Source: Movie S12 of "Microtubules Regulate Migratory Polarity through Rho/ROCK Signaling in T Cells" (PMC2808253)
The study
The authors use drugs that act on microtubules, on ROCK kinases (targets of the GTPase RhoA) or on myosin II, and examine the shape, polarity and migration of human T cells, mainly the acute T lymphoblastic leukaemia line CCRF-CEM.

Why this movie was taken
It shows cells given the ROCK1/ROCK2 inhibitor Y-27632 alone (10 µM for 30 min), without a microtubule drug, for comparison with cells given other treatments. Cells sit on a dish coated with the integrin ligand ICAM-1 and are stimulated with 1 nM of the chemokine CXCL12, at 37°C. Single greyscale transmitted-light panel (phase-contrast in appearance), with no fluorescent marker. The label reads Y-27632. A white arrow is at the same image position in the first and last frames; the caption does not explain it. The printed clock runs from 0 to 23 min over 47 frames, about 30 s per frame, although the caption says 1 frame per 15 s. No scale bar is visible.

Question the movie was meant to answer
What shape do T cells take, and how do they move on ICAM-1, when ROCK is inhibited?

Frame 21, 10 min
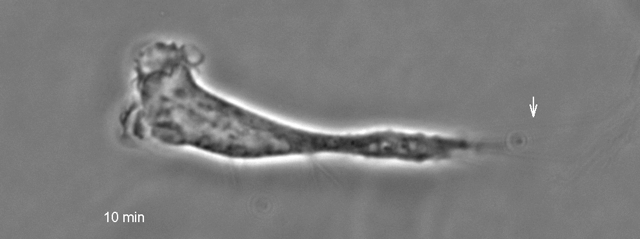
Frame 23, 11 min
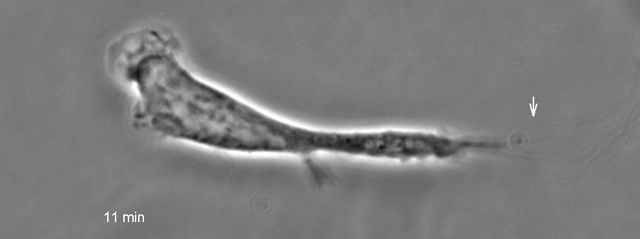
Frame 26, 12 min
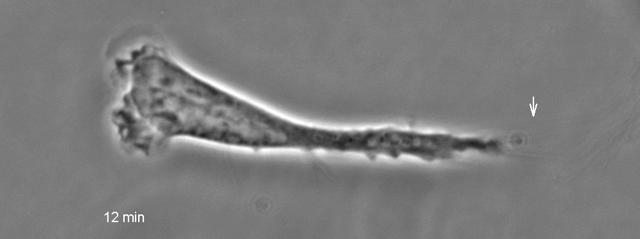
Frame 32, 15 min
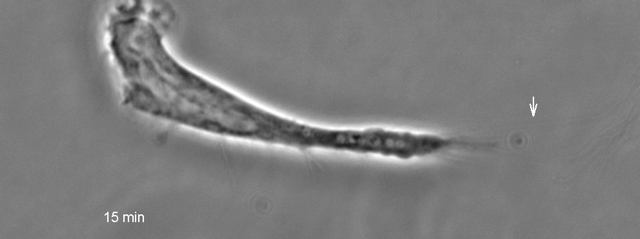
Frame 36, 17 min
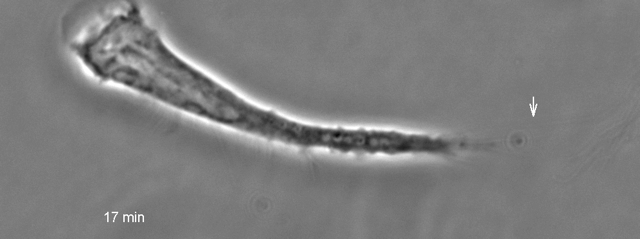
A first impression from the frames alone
A second strand anchored to the dish persists about 12 min and produces its own small side protrusion when the neck reaches it. Seen: besides the neck fan in the notes, a second strand lies closer to the head (clear by frames 19-22, faint at 31-32). Its outer end stays at about the same spot on the dish while the cell moves forward and sideways. By frames 41-44 the strand is a long straight line between that spot and the neck. At frame 41 a dark knob sits where the strand meets the neck, and it is gone by frame 43. Known: retraction fibres stay attached at old adhesions, and RhoA/ROCK and myosin help restrict side protrusion in leukocytes. Inference: a second site makes it less likely that the first fan was a one-off. Retained adhesions or fibres may locally restart actin assembly when ROCK is blocked. A passive membrane bead pulled out by the taut fibre is the main alternative.

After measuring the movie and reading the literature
Brief knobs recur on a T cell's side-strands
In one T cell given a ROCK inhibitor, a second thin strand stays stuck to the dish for about 15 minutes and carries one clear single-frame dark knob, while larger swellings come and go at a first strand; an untreated cell also shows a swelling where a strand joins it, so a drug effect is not shown.

The tests that would decide the mechanism cannot be run here: there is no actin or integrin marker and no matched control at this magnification. What follows is one cell.

As this T cell crawls and bends, its outer flank pulls away from the dish and leaves thin fibres. The second fibre is real: a small bundle visible on and off from frame 16 to about 46. Its outer end stays near x=237 while its visible length grows from about 25 to 60 px. That is how a retraction fibre pinned at an old contact behaves. A static stripe blurs the exact tip.

The knob is real but modest. At frame 41 a blob about 8 px wide sits on the strand, joined to the neck by a thin bridge, and it is absent in frames 40 and 42. It is the only strong event there (1 run at threshold -20). Two weaker runs, frames 20 and 34, come before the neck arrives, so the timing claim fails. It never becomes a sheet.

The first site is more active, with 4 strong runs (frames 23-24, 27, 30-31, 39), including a web between diverging fibres at frame 23. At threshold -12, none of nine off-site bins has an event; at -8, two do. The sites were picked after seeing the events. Other facts point the other way: a blob without a visible strand in frames 32-33, a comb of mostly plain fibres nearer the head, one dark value on the opposite flank and many knobs on the tail. So 'the fan was not a one-off' holds for the first site; 'strands make knobs' is only suggested.

The drug link is not shown. In Movie S4 an untreated cell has a dark swelling on a flank fibre that merges into the uropod over some 30 s. In Movie S9, after nocodazole and then Y-27632, tail strands are beaded. Passive or tension-driven swelling fits the frame-41 knob best; an active sheet is plausible at the first site. Both are inference.

The paper cites this movie only for attached tails. Its Fig 9B outlines show side spikes in all four ROCK-inhibitor examples fully seen and no comparable long ones in two controls, without discussion in what I read. So side spikes as such are already in the paper; their time course is not. Swellings that form and shrink on retraction fibres are known in NRK cells (PMC9950420). I score this as a new case of a known kind. The deciding test is F-actin imaging of flank fibres at 1 frame/s with and without Y-27632.

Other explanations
(a) Retained adhesions restart actin because ROCK is blocked. For: frame-23 web and 4 strong runs at one place; Fig 9B shows flank spikes in the ROCK-inhibited cells. Against: swelling on a strand in the untreated S4 cell; mostly knob-free comb; no actin marker. About 12% as stated.
(b) Passive bead or tension pearling. For: one-frame, 8 px knob; beaded strands in S9; published swellings that form and shrink on retraction fibres. Against: does not explain the frame-23 web. About 50% for the frame-41 knob.
(c) Focus or compression artefact. For: strands fade in and out. Against: halo bridge, position on the strand, no significant relation of second-site darkness to sharpness. About 5%.
(d) Chance surface bristle, as on the tail. For: many tail knobs; only 1 strong event at the second site. Against: 0 of 9 off-site bins at -12, with sites chosen post hoc. About 15%.
(e) Debris. For: a strand-free blob shifts by about 6 px over frames 32-33, so loose material or a detached remnant is present. Against: halo bridge at frame 41. About 5-10%.

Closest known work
Nearest opened: PMC9950420 (passages). Same: puncta and swellings on retraction fibres near the cell body, some forming and shrinking back, with tension shown to drive swelling in its model system. Different: NRK cells with tetraspanin-4, no ROCK inhibitor.
PMC4167701 (passages). Same: lamellipodia advance and retract over adhered filopodia. Different: front edge of fibroblasts; blocking myosin light chain kinase suppresses the cycles.
PMC4848558 (passages). Same: Y-27632 lengthens monocyte tails; it cites branched RhoA/RhoB-null macrophages with poor lamellipodial retraction. Different: no recurrent strand knobs in the passages read.
PMC2808253 (source, opened): static side spikes in Fig 9B, attached tails.
PMC3522597 (passage opened): not relevant on reading. PMC11900186 (abstract opening only): tension-driven bulging at fibre junctions.
Left as new: only the time course, i.e. repeated swelling at a fixed strand site on the neck flank of one ROCK-inhibited T cell.

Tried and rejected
Corrections to my first version: 'every signal beyond -11.5 falls on the strand sites' was circular, since -11.5 was the off-site extreme; it is replaced by counts at several thresholds. The first site is 4 runs at the strict threshold (5 at -16), not 'at least five'. The searches numbered nine, not ten.
Measurements that failed or went against the reading: whole-window dark-pixel count in S4 mixed body with fibre and was uninformative. Column thickness in S4 also mixed in the detached tail piece, so the S4 swelling rests on the images. Ridge tracing of the strand tip was contaminated by a static stripe. Time-median dark columns at 270 and 353 show that static or shading stripes exist beside the strands. Strand-free blob in frames 32-33, mostly knob-free comb, opposite-flank value in frame 22, and tail knobs all weaken exclusivity.
Rejected: 'only when the neck arrives' (earlier darkenings at 20 and 34, fainter at 31). Not upheld: 'only under ROCK inhibition'. Nine literature searches, titles and abstracts only, showed no T-cell report of recurrent knobs on retraction fibres.

